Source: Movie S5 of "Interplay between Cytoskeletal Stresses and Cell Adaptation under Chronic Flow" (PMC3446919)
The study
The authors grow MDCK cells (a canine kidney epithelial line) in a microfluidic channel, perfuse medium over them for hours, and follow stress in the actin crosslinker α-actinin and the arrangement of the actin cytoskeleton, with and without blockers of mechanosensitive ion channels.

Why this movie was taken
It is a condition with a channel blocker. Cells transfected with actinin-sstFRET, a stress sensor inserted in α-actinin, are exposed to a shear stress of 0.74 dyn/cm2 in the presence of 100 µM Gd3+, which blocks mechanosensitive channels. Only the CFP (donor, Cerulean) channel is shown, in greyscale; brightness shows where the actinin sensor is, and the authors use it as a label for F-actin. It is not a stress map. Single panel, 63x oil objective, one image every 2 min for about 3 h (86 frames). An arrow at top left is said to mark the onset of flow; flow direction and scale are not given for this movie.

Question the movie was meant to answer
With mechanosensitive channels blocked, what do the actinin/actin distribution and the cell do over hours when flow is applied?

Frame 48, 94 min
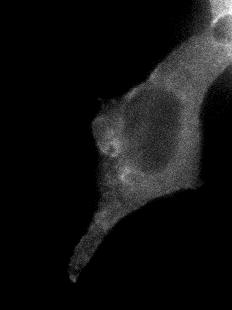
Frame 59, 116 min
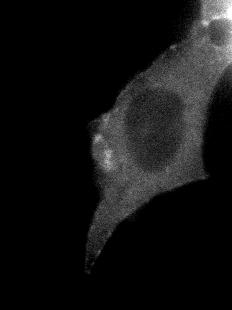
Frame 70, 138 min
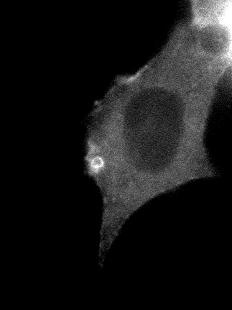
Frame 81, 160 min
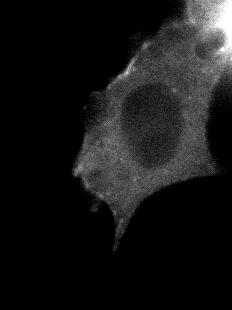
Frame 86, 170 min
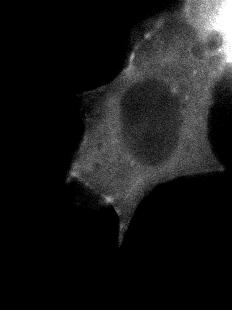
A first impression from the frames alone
A dark rounded body appears under the neck margin just after the actinin line buckles into a small loop, suggesting a second macropinocytosis-like site. Seen: at 140 min the marginal actinin line carries a small curl that looks like a loop. At 144 min a rounded actinin-poor body lies directly beneath the curled line, and similar dark rounded areas remain there at 154, 160, 164 and 170 min. The notes describe the curls but not these bodies. Known: macropinocytic cups close from curled actin-rich ruffles and leave fluid-filled vesicles that exclude cytosolic probes. Inference: fluid is engulfed at this margin. The order of curl then dark body supports uptake better than the shoulder ring alone. Thin cytoplasm or a fold beneath the bundle is the main alternative.

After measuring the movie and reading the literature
Dark spot under cell edge predates the curl
A small dark patch beneath the edge of one kidney cell is real, but a dark patch was already at that place in all five images taken in the ten minutes before the bright edge line curled, so the curl is unlikely to have made it.

Whether the dark patch is a fluid-filled vesicle cannot be tested here: there is no membrane marker, fluid tracer or depth information. What can be tested is the order of events, on which the first reader's inference rests, and that test goes against it.

At 144 min a dark, actinin-poor patch does lie directly under a bright kink in the neck margin, about 24% below its surroundings against a 5% spread in ordinary cytoplasm, with steady focus. But a dark patch was already there. I fitted its drift using only 144-154 min, projected it back, removed the normal dimming towards the edge, and compared the site with equally searched windows along the margin. It was darker than every window in 5 of 5 frames before the curl (130-138 min), and in 15 of 15 from 130 to 158 min. From 110 to 126 min it was not. This is one patch in one cell; there were only 6-10 windows per frame and frames are not independent, but the reader's own refuting condition, 'already present before the curl', is met.

Some measurements favour the reader. Contrast weakens at 140-142 min and then becomes deepest at 144 min, so the patch changes with the curl, and a second body replacing the first is not strictly excluded. The early patch also lies 3-4 pixels off the extrapolated line. Yet the curl never resolves as a closed loop; it is a saturated, kinked rod. After 160 min positions jump, so continuity to 170 min is not established.

What is it? Seen: it emerges at 128-130 min as a bright blob moves off along the margin, and ends deeper inside the cell as the edge advances. Inferred: locally thin or recessed cytoplasm is my first choice (about 45%). Its border is softer than that of a sharp dark body nearby. Against this, it is darker than edge thinning alone predicts and is compact. A vesicle formed before the curl is a close rival (about 32%); engulfment by the curl is about 9%.

The sequence was seen in 0 of 2 other CFP movies, each one field sampled, so that is weak. A dark body beside the nucleus in the static movie shows that such patches do not require flow or Gd3+.

The paper does not mention the patch; its Fig. 4c at 162 min shows dim areas there without comment, and Figs 5, 6, S1 and S2 do not address it. The nearest paper opened, PMC8355319, describes voids that follow ruffle closure; here darkness precedes the curl. What remains is an ordinary, unidentified dim patch at a motile margin, without support for a second uptake site.

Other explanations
1. A vesicle or vacuole formed before the curl, perhaps from the 118-128 min blob, about 32%. For: it emerges as that blob leaves, is compact, lasts nearly 30 min, about 2-2.7 um. Against: no cup or closure resolved, softish border, no marker.
2. Engulfment by the 140-144 min curl (the first reader), about 9%. For: contrast is weakest at 140-142 min and deepest at 144 min, under the bright kink. Against: a dark patch at that place in 5 of 5 earlier frames, the reader's own refuting condition; no closed loop resolved. It would need a second body replacing the first.
3. An existing organelle or other probe-excluding body moving into view, about 11%. For: other dark round bodies in this movie and in static S3. Against: not traceable before 128 min.
4. Noise, focus or display, about 3%. Against: depth 4-5 control SD at 144 min, 15 of 15 frames, steady focus. Bundle saturation does exaggerate contrast by eye.

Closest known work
Nearest, opened: PMC8355319 (passages), macropinosome formation by lattice light-sheet in macrophages. Same: ruffles curve and collide, a maintained intracellular void marks success, and some that look closed collapse. Differs: 3D membrane imaging, and the void follows closure; here the dark patch comes before the curl and no closure is seen.
PMC4689489 (passages): fibroblast ruffle to C-shape to cup to closed macropinosome. Same staged sequence as the reader invoked; it is not resolved here.
PMC9012786 (passages): Piezo1 activation inhibits EGF-driven ruffling and macropinocytosis in A431 cells; related only through mechanosensitive channels.
Abstract only: PMC4823870 (calcium-dependent constitutive macropinocytosis), PMC9136143 (Piezo1 calcium influx and ruffling).
What is left as new: only one unidentified dark patch at a moving margin in one Gd3+-treated MDCK cell under flow. My searches found no paper on that exact setting, which is not evidence of importance.

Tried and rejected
Simple edge taper as the whole cause: rejected by depth correction. Persistence of the 114-118 min dim strip as the cause: weakened, since the site was not dark for its depth before 128 min. Focus or exposure change: rejected. Superseded tests: ranks in a check (unequal search) and margin points in a check (unequal depth), both replaced by a check. Failed: registration in a check, detector in a check. Limited: detector in a check misses the visible S3 body. FRET movie: uninformative.

